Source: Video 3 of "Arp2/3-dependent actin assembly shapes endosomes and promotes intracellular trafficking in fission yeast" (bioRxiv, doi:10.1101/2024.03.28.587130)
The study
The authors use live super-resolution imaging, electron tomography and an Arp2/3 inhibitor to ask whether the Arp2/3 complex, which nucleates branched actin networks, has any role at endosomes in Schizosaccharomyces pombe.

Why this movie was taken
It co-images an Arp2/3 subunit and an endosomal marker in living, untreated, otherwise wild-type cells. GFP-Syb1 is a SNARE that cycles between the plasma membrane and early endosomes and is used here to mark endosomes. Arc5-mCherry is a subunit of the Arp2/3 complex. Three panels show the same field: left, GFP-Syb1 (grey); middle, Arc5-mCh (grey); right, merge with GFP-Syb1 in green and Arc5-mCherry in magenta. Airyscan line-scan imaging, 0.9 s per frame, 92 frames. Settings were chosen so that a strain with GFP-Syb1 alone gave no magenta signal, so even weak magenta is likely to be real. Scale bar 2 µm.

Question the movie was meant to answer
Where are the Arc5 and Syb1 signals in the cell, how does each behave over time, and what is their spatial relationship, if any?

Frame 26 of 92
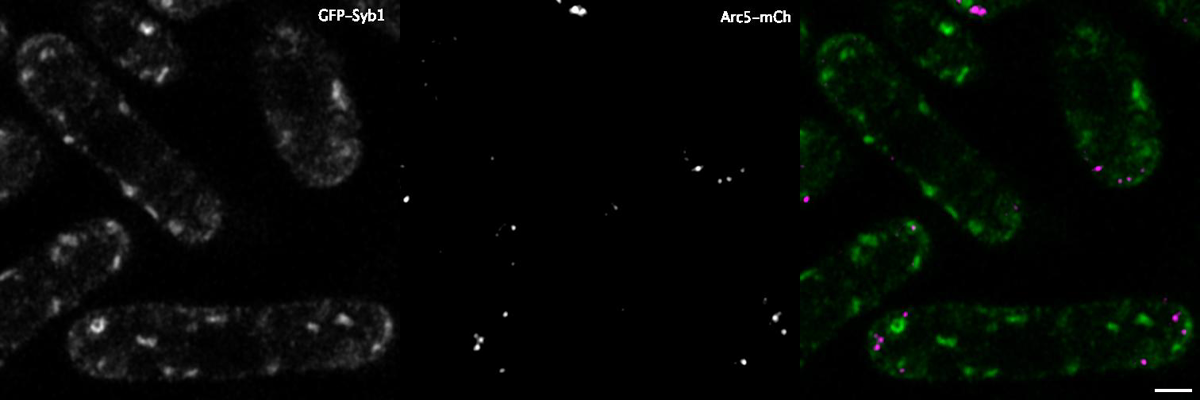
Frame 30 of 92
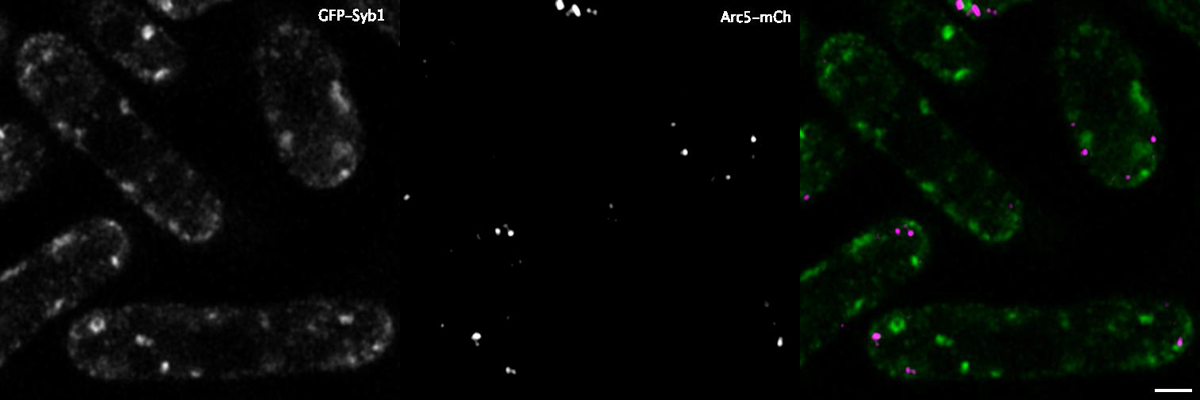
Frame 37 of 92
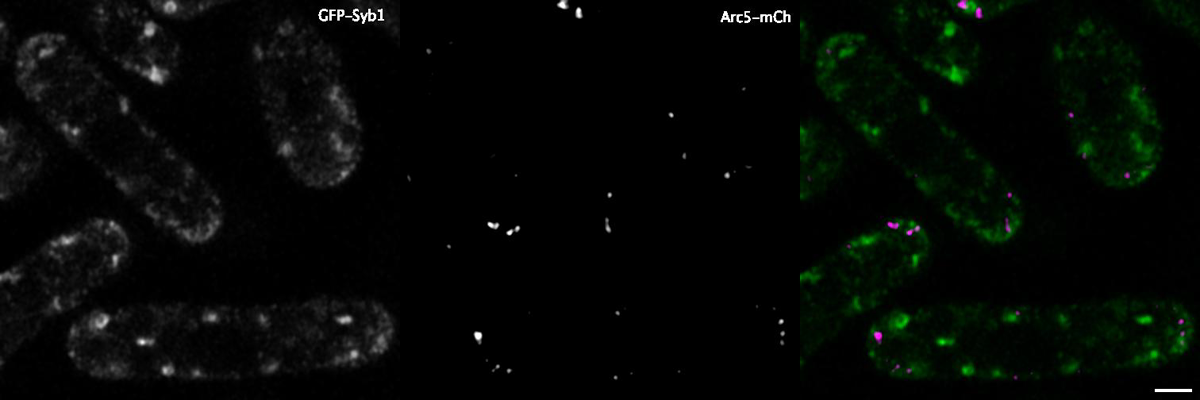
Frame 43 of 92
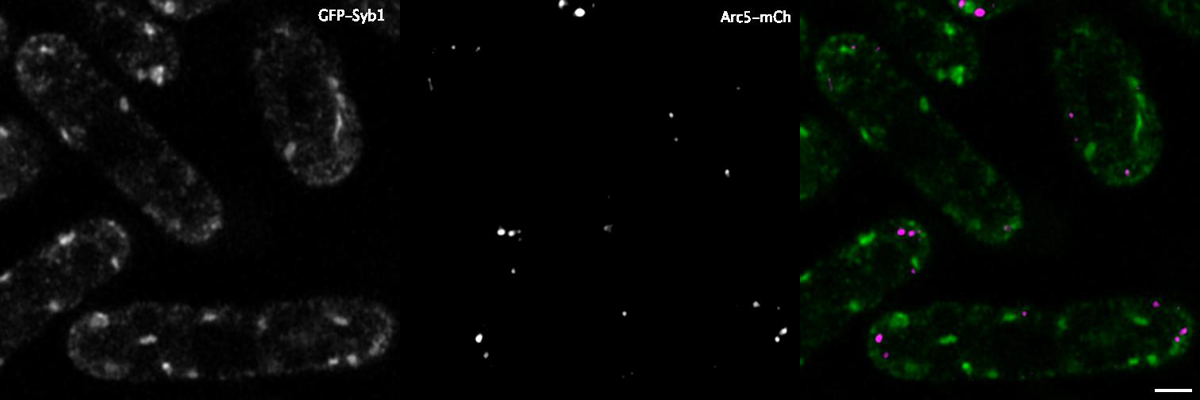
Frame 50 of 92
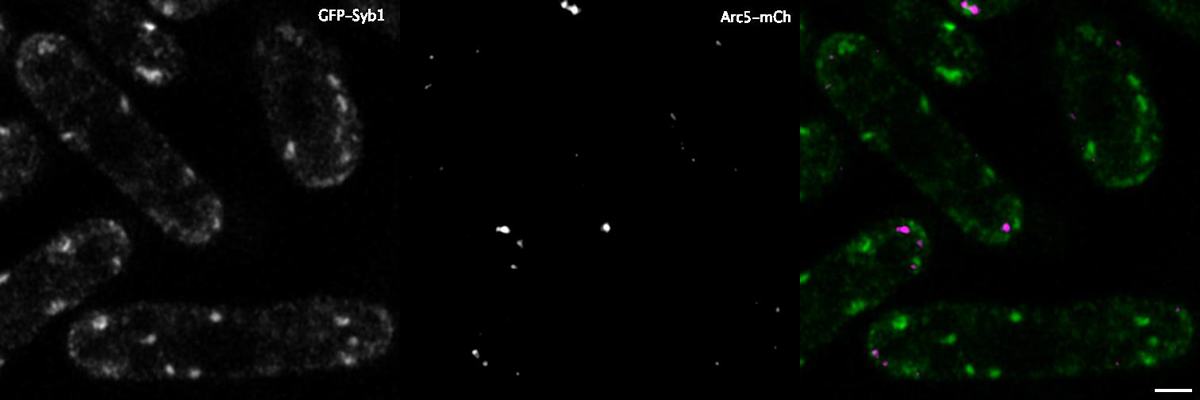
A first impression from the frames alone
A stationary endosome has Arc5 repeatedly at its cortex-facing side. Frames: a diffuse Syb1 patch is clear by 29 and becomes a compact rod. It stays within roughly 0.6 µm for about a minute while other endosomes pivot and wander. Arc5 lies at or just outside its cortical end in 29-37, then weakly around 50-55 and 76-79, and again in 89-92. Nearby cortex already had a bright Arc5 spot before the body became clear (15-26). The notes described the first and last contacts without linking them to one parked body. Inference: the endosome may be tethered beside a patch hotspot, giving short-range delivery of endocytic vesicles. Alternatively both may simply persist in a crowded region behind the tip.

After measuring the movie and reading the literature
A drifting endosome beside ordinary actin patches
One endosome near the side of a yeast cell is approached by several short-lived actin-branching spots, but it drifts along the cell edge like other endosomes and meets the spots about as often as the same cell's nearby edge does without an endosome.

What cannot be tested comes first: tethering, vesicle fusion and cause, because no movie perturbs contacts or shows depth. Two tests could be run, mobility and Arc5 frequency at matched cortex. Both went against the proposal that an endosome is parked at an endocytic hotspot. All of this concerns one body in one cell.

The objects are real. A Syb1 body behind the oval cell's lower tip is trackable in frames 20-92 and turns from diffuse to a bright rod. Arc5 lies close to it in all 12 frames from 28 to 39, then briefly around 45-52, 55, 75-79, 82 and 88-92.

It is not stationary. It travels 1.56 µm along the cortex in frames 26-92 and is quiet only in 39-57. Its mean squared displacement is at or above that of 25 of 48 other bright tracks at 5 frames, 38 of 48 at 10 and 33 of 37 at 20. Its distance from the cortex is narrow, but 11 of 26 other peripheral tracks are as tight or tighter.

Arc5 is not special there. The body has Arc5 at its cortex in 42% of frames; the flanks behind the same tip have it in 42% and 36% of moments without bright Syb1. In 5 of 5 comparable flanks Arc5 was no higher with Syb1, though one had only 3 Syb1 samples. A time-shifted path gives 33% against 34%. My mirror-flank control was weak, since that flank held an endosome in 84% of frames.

Some numbers point the other way. The body's Arc5 rate is nearly twice the perimeter average, three times the median Syb1 track, and Syb1 flanks win when pooled (0.198 against 0.110). I read these as the effect of an active cell end (inference), because the difference reverses within flanks. In Video 2, 4 of 10 tracks have clearly more actin than their time-shifted value, so association at other endosomes is not excluded.

Arc5 also changes sides: lower end, upper-left flank, lower end. Spots in frames 13-16 reached 2.3-2.8 µm from the tip, where the body arrived about 45 frames later; Arc5 was then mostly absent beside it.

The simplest account is a drifting endosome among ordinary patches; the 10-11 s contact fits patches that last about 20 s. Some may deliver vesicles, but no fusion is seen. The source paper shows a nearly identical peripheral configuration in Fig S4B and mentions incoming vesicles. Only a negative measurement on one body is left.

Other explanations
1. Tether beside a patch hotspot: about 3%. For: narrow distance from the cortex. Against: 1.56 µm travel, MSD not reduced, no Arc5 excess over the same end without an endosome, and depth scatter that is ordinary: 11 of 26 other peripheral tracks are as tight or tighter. Early Arc5 (frames 13-16) reached 2.3-2.8 µm from the tip, a zone the body occupied only about 45 frames later, when Arc5 beside it was mostly absent (frames 56-74).
2. Some Arc5 spots are vesicles delivered to this endosome: about 35%, compatible with the best explanation. For: gap closes to 0.05 µm in 28-39; spot depth rises from 0.08 to about 0.4 µm in 85-92, with the spot missing in some frames. Against: no fusion seen, patch stays put.
3. Arp2/3 assembled on the endosome, the authors' preferred view: about 10% here. Against: spots lie outside the Syb1 body at patch-like depth. Not excluded for other endosomes.
4. The brightening is movement into focus rather than maturation: about 50%; untestable in one plane.
5. Crosstalk: under 2%; the authors adjusted the channel with a GFP-only strain (Methods), and Arc5 does not follow Syb1 brightness.

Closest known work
Nearest: the source preprint 10.1101/2024.03.28.587130 (opened, passages and figures): same strain design, Arc5 beside peripheral endosomes (Fig S4B). What is left beyond it: a mobility and matched-cortex measurement for one body, which came out ordinary.
PMC4775215 (opened, passages): in budding yeast endocytic vesicles move to early endosomes along actin cables, and endosome motility was little affected by CK-666. Same: vesicles meeting endosomes. Differs: species, markers, moving endosomes.
PMC6977972 (opened, passages): fission-yeast endocytic patch proteins persist about 20 s. Same: timescale and Arc5 as a patch protein. Differs: no endosome.
PMC10361720 (opening of abstract only, not opened): early/sorting compartment within the budding-yeast TGN; background only.

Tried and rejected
- Stationarity: rejected by MSD; frames 40-92 and 57-92 do not rescue it.
- Arc5 excess: time-shift p 0.16 or above in all nine settings. That null keeps the body on its own flank, so it tests timing, not position.
- Mirror position (0.36 against 0.34) is not an endosome-free control: bright Syb1 was there in 84% of frames. I therefore ran the endosome-free test.
- Positive control: the distance measure recovers the visible contact of 28-39.
- Endosome pulled to the patch: not supported; the body keeps moving the same way afterwards and passes the patch position.
- Special cortical confinement: rejected, 11 of 26 peripheral tracks as tight or tighter.
- Not runnable: tethering and mobility after actin or ER-plasma membrane contact disruption.
Limits: one body, one plane, Arc5 clipped at 255, automatic tracks that may include fragments of one body; the flank test covers 6 flanks of 2 cells, and the bottom rod merged with a neighbour and was left out.

